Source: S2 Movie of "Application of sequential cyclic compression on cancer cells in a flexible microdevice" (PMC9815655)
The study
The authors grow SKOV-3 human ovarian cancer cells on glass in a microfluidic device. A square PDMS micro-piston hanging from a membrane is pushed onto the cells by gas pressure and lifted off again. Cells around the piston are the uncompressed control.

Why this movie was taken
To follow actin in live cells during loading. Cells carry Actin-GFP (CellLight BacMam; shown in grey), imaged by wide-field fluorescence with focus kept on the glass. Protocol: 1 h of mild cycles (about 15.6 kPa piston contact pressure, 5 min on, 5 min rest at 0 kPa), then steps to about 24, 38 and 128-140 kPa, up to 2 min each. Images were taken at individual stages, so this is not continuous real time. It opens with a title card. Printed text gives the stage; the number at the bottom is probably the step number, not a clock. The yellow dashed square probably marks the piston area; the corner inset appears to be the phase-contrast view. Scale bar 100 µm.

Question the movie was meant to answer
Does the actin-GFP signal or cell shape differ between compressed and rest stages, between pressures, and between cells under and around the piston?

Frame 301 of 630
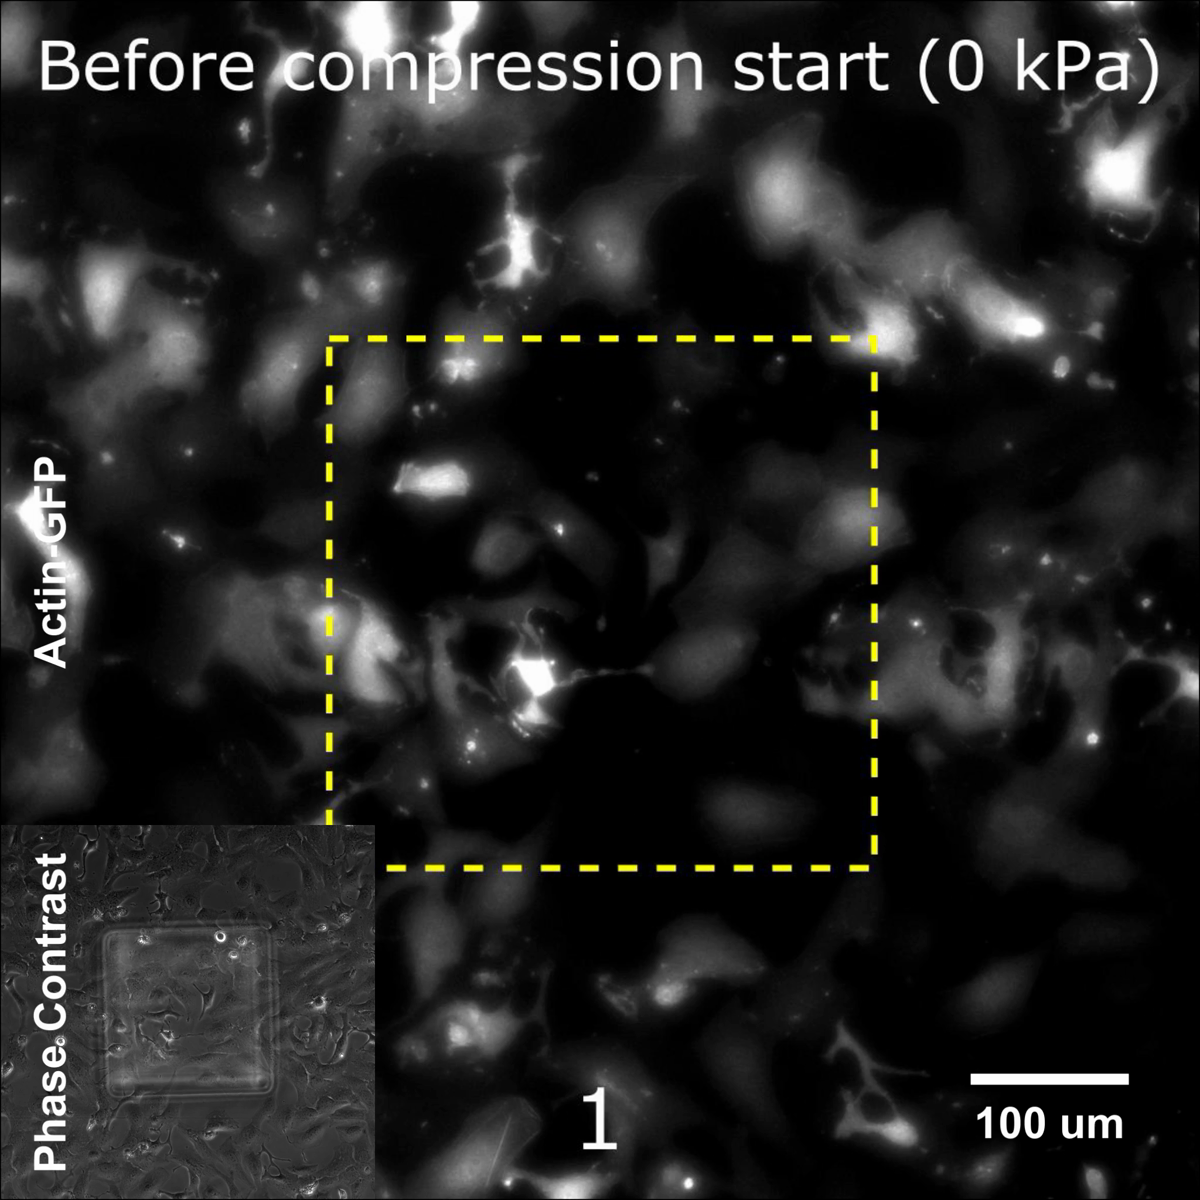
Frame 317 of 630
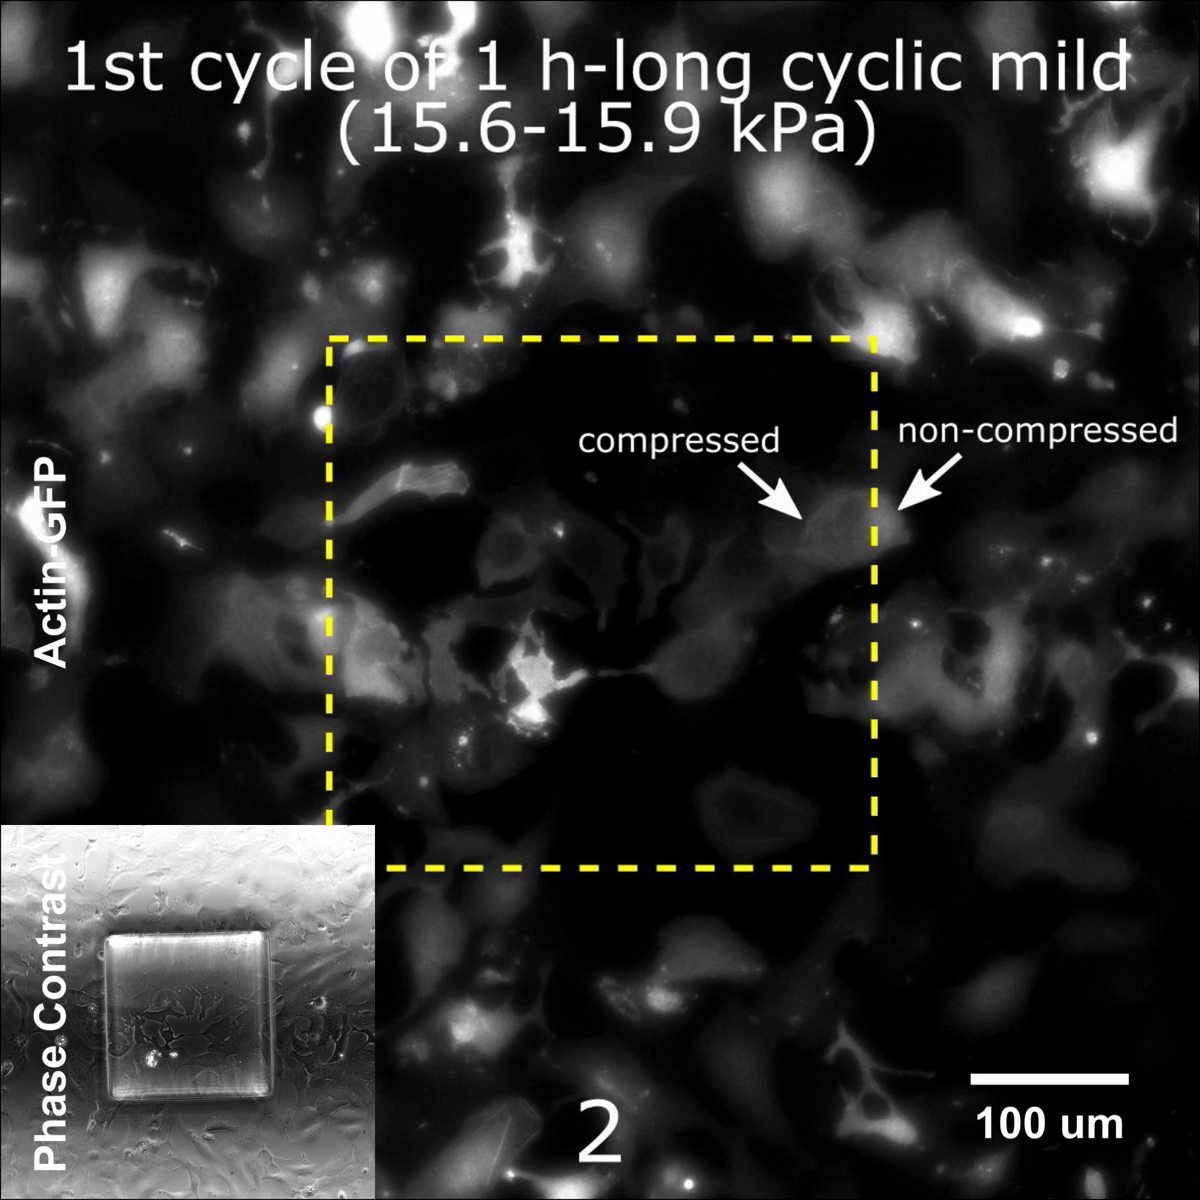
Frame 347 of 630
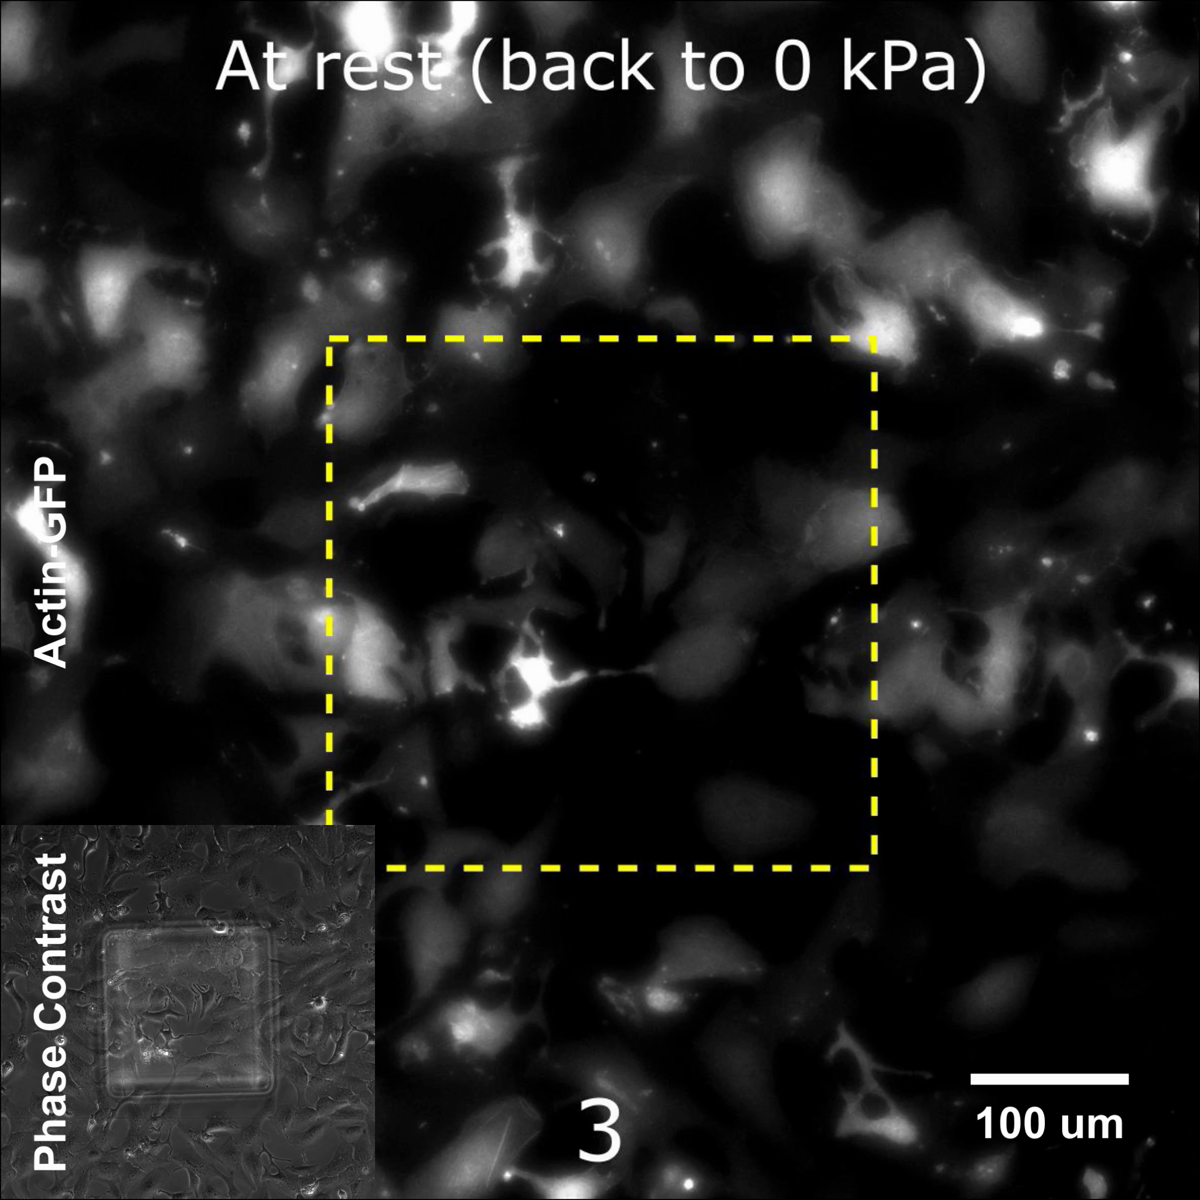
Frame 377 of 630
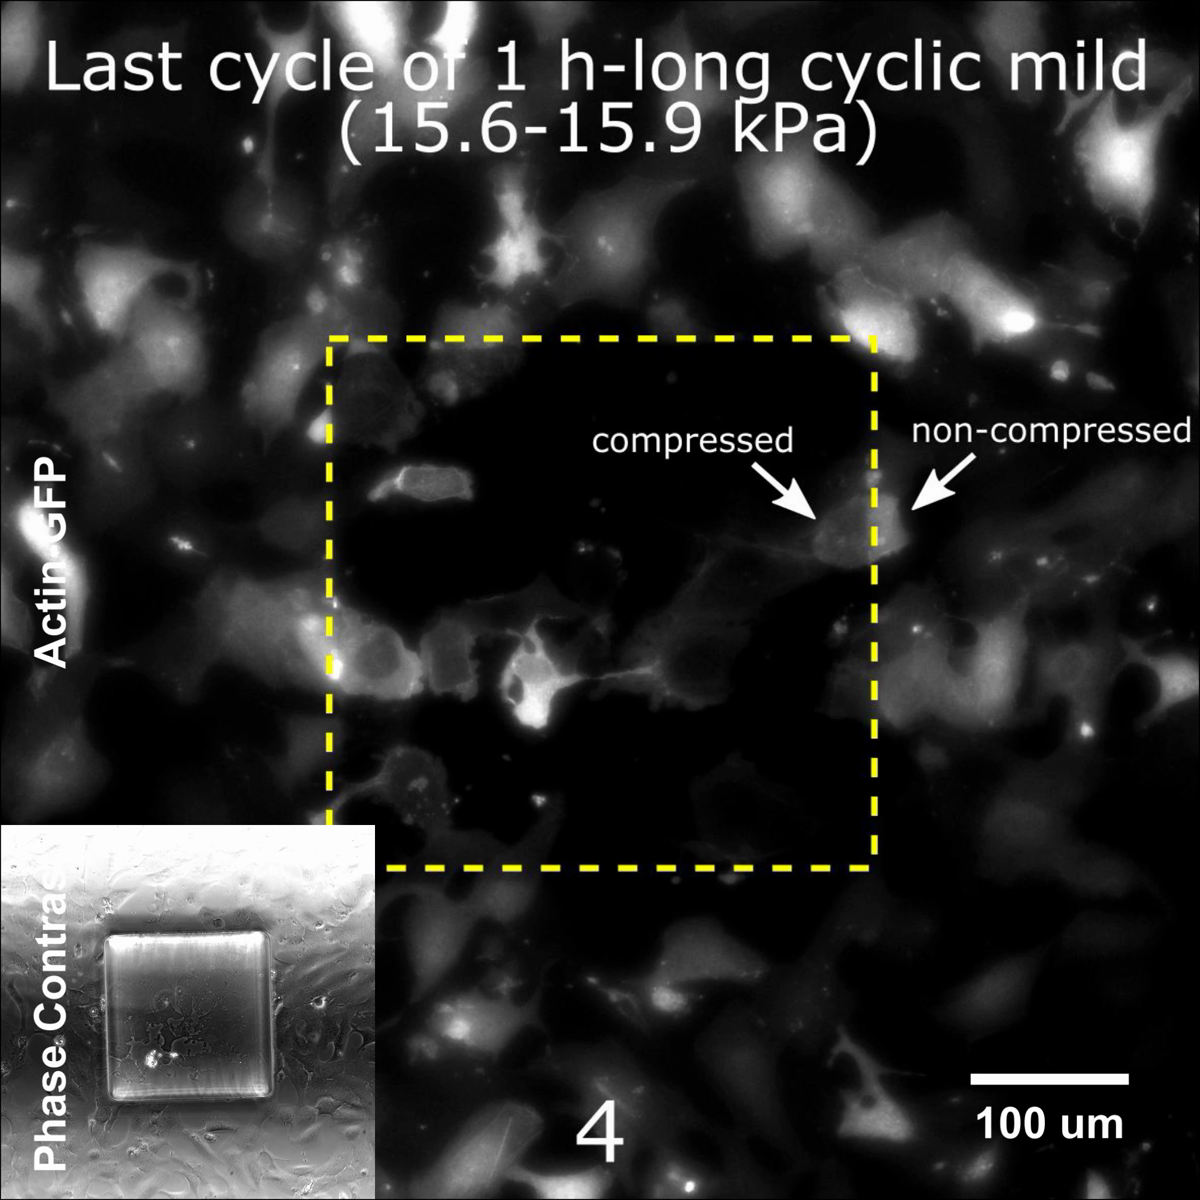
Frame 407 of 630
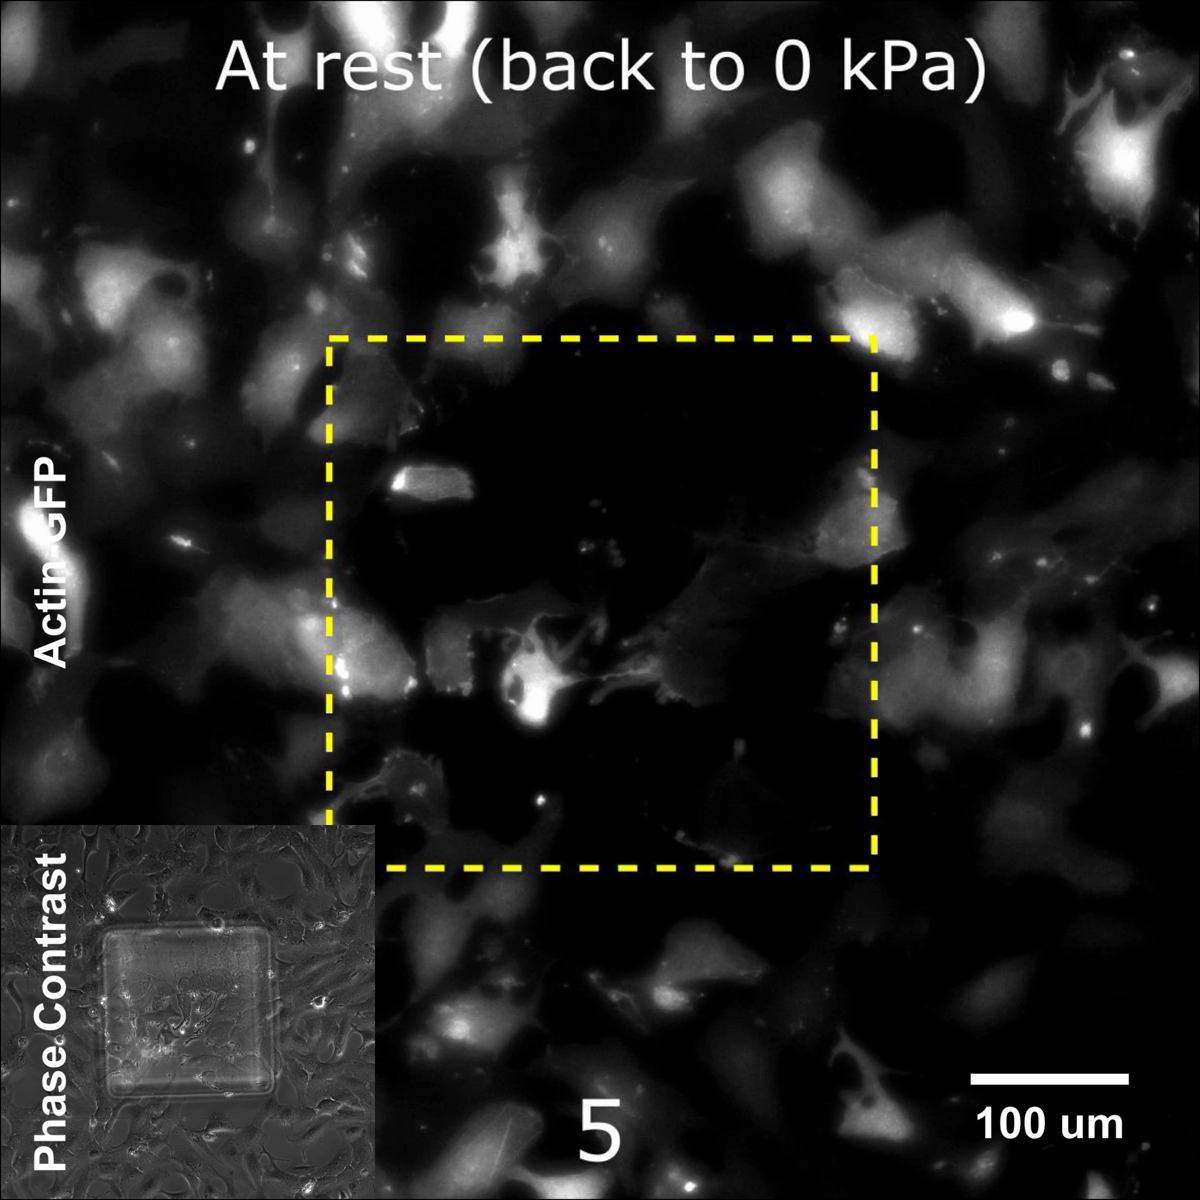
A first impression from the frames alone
Loaded-to-free Actin-GFP ratio falls one way across successive rests in a single cell. Frames and earlier notes: the loaded part starts brighter than the free part, and the ratio falls across rests from about 1.7 to 1.4, 1.05, 0.8, 0.6 and 0.5, while the outline holds and the free part ends brighter than at the start. Each rest regains part of the drop, so it resembles a ratchet rather than a sudden rupture. Inference: cytoplasm pushed across the border may return incompletely because the loaded cortex stays collapsed or crosslinked, the nucleus moves, or the cell slowly migrates out from under the piston. Slow leakage from the loaded side could add to this. A lasting front-back asymmetry set by local squeezing would be a form of mechanical memory. It is one cell, and flattening and focus affect the ratio.

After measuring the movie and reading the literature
Squeezed half of one cell empties sideways
In one cancer cell lying half under a pressing piston, the actin-GFP signal shifted step by step from the pressed half to the free half over the three strongest squeezes while the total changed little, but most other border sites mainly lost signal.

The decisive tests are missing: no volume marker, nuclear marker, height, constant-pressure cycles or longer recovery. The test that could be run, other cells on the border, supports a falling share but mostly not transfer. What follows rests on one cell.

When a piston lands on half of an adherent cell, its contents can move into the free half. In the labelled SKOV-3 cell on the right border, the loaded-to-free ratio at rest falls 1.60, 1.30, 0.99, 0.80, 0.58, 0.51, with partial regain after every load. The first two steps are doubtful. Neighbours overlap the loaded side before the mild hour, and subtracting their haze leaves the loaded share flat at 0.66, 0.64, 0.65 before it falls to 0.61, 0.55, 0.49.

The fall over the three stronger loads is sound. The share drops from 0.56 to 0.40 while the total falls 6.5%: 84 thousand units leave the loaded side and 55 thousand appear on the free side. Unloaded boxes of the same shape change by at most 0.09, against 0.16, although unloaded cells do reshape during the earlier hour.

Across seven border sites the loaded share ends lower in all and falls at every rest in five. Yet four lose 27-46% of their total, and only the target shows a near-balanced exchange over stages 5 to 9, and there only half of the loss reappears. The left cell loses 148 thousand inside and gains 37 thousand outside before losing a third of its signal at the severe step. Loss is thus the commoner outcome, and the boxes contain neighbours.

For the target, displacement of cytoplasm with incomplete re-expansion is the likeliest cause, inferred and not shown. Retraction of the loaded side, focus and some leakage may contribute. A ratchet or memory is not supported: pressure rises at each late step, rests are about ten minutes, and nothing follows the last one.

The paper plots the falling rest signal for the whole piston and says border cells are deformed or damaged in the compressed part. Reviewers raised both open points, redistribution versus structural change and pressure versus accumulated stress. The present budget favours some redistribution in one border cell and does not overturn the paper's reading for the others or for cells wholly under the piston.

Residual deformation after repeated loading and cytosolic flow from local squeezing are known. This is a single new case of known kinds.

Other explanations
1. Real loss (leakage, detachment or rupture): main cause in the target about 15%; the commoner pattern over the border sites. For: totals fall 27-46% at 4 of 7 sites, and the left cell from stage 5 to 9 loses 148k inside while gaining only 37k outside, then loses 32% of its signal at the severe step. Against, for the target: its free side gains 50-55k, which loss cannot do.
2. Active migration or contraction away from the piston: about 15%, may co-occur. For: unloaded cells reshape strongly over the hour (half-ratios up to 1.8-fold), the loaded edge draws in, and the authors suspect it for another cell. Against: the free edge does not advance, unloaded cells hardly change from stage 5 to 11, and the share flips with each load.
3. Cell height and focus only: about 10%. Wide-field without z-stacks cannot exclude it. Against: the two halves change in opposite directions.
4. Overlapping neighbours: likely explains much of the fall from stage 1 to 5, not the later fall.
5. Bleaching, gain, stage drift: under 3%. Unloaded totals mostly within about 10%, with a rise of about 4% at stage 11 that may explain small free-side gains at other sites but not the target's 27-36%; left control patch static within about 2 px.
6. Debris at the border: small; a bright body is there in stages 4-10 and gone at 11, when the ratio is lowest.

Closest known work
Nearest opened: PMC9815655 (source): population loss of Actin-GFP with partial regain at rest and a qualitative remark on half-compressed cells. Left as new: a within-cell partition series in one cell.
PMC6198036 (opened at passages): cyclic compression of whole single MCF-10A cells with eGFP and Lifeact-RFP; height recovered after cyclic compression at 0.5 Hz. It cites Bonakdar 2016 (not opened) for residual deformation growing with repeated tensile load. Same: repeated load and residual strain. Differs: whole cell, full recovery.
PMC8061695 (opened at passages): review of cell plasticity and ratchets. Same concept; no half-cell compression.
PMC13008352 (opened at passages): local deformation drives cytosolic flow over seconds; induced pressure gradients can last minutes. Same: local squeezing moves cytosol. Differs: no repeated loading, no lasting partition.
PMC12340534 (search abstract only): recovery of compressed chondrocytes.

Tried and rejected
My first draft said the left-border cell repeats the transfer; rejected, since from stage 5 to 9 its free side regains only 37k of 148k lost. It also used the full fall from 0.65 to 0.40 as transfer; rejected because subtracting neighbour haze leaves the share flat to stage 5. Thresholded-mask totals: rejected, mask area changes with neighbours. Stage drift: rejected. Nucleus crossing the border: a dim oval stays near x 840-855 but there is no nuclear label, so untested. At the top-right site the total rises 34% because a neighbour enters the box, so fixed boxes are not clean single-cell budgets (inference). Ten searches found no half-compressed-cell series, within open-access abstracts only.

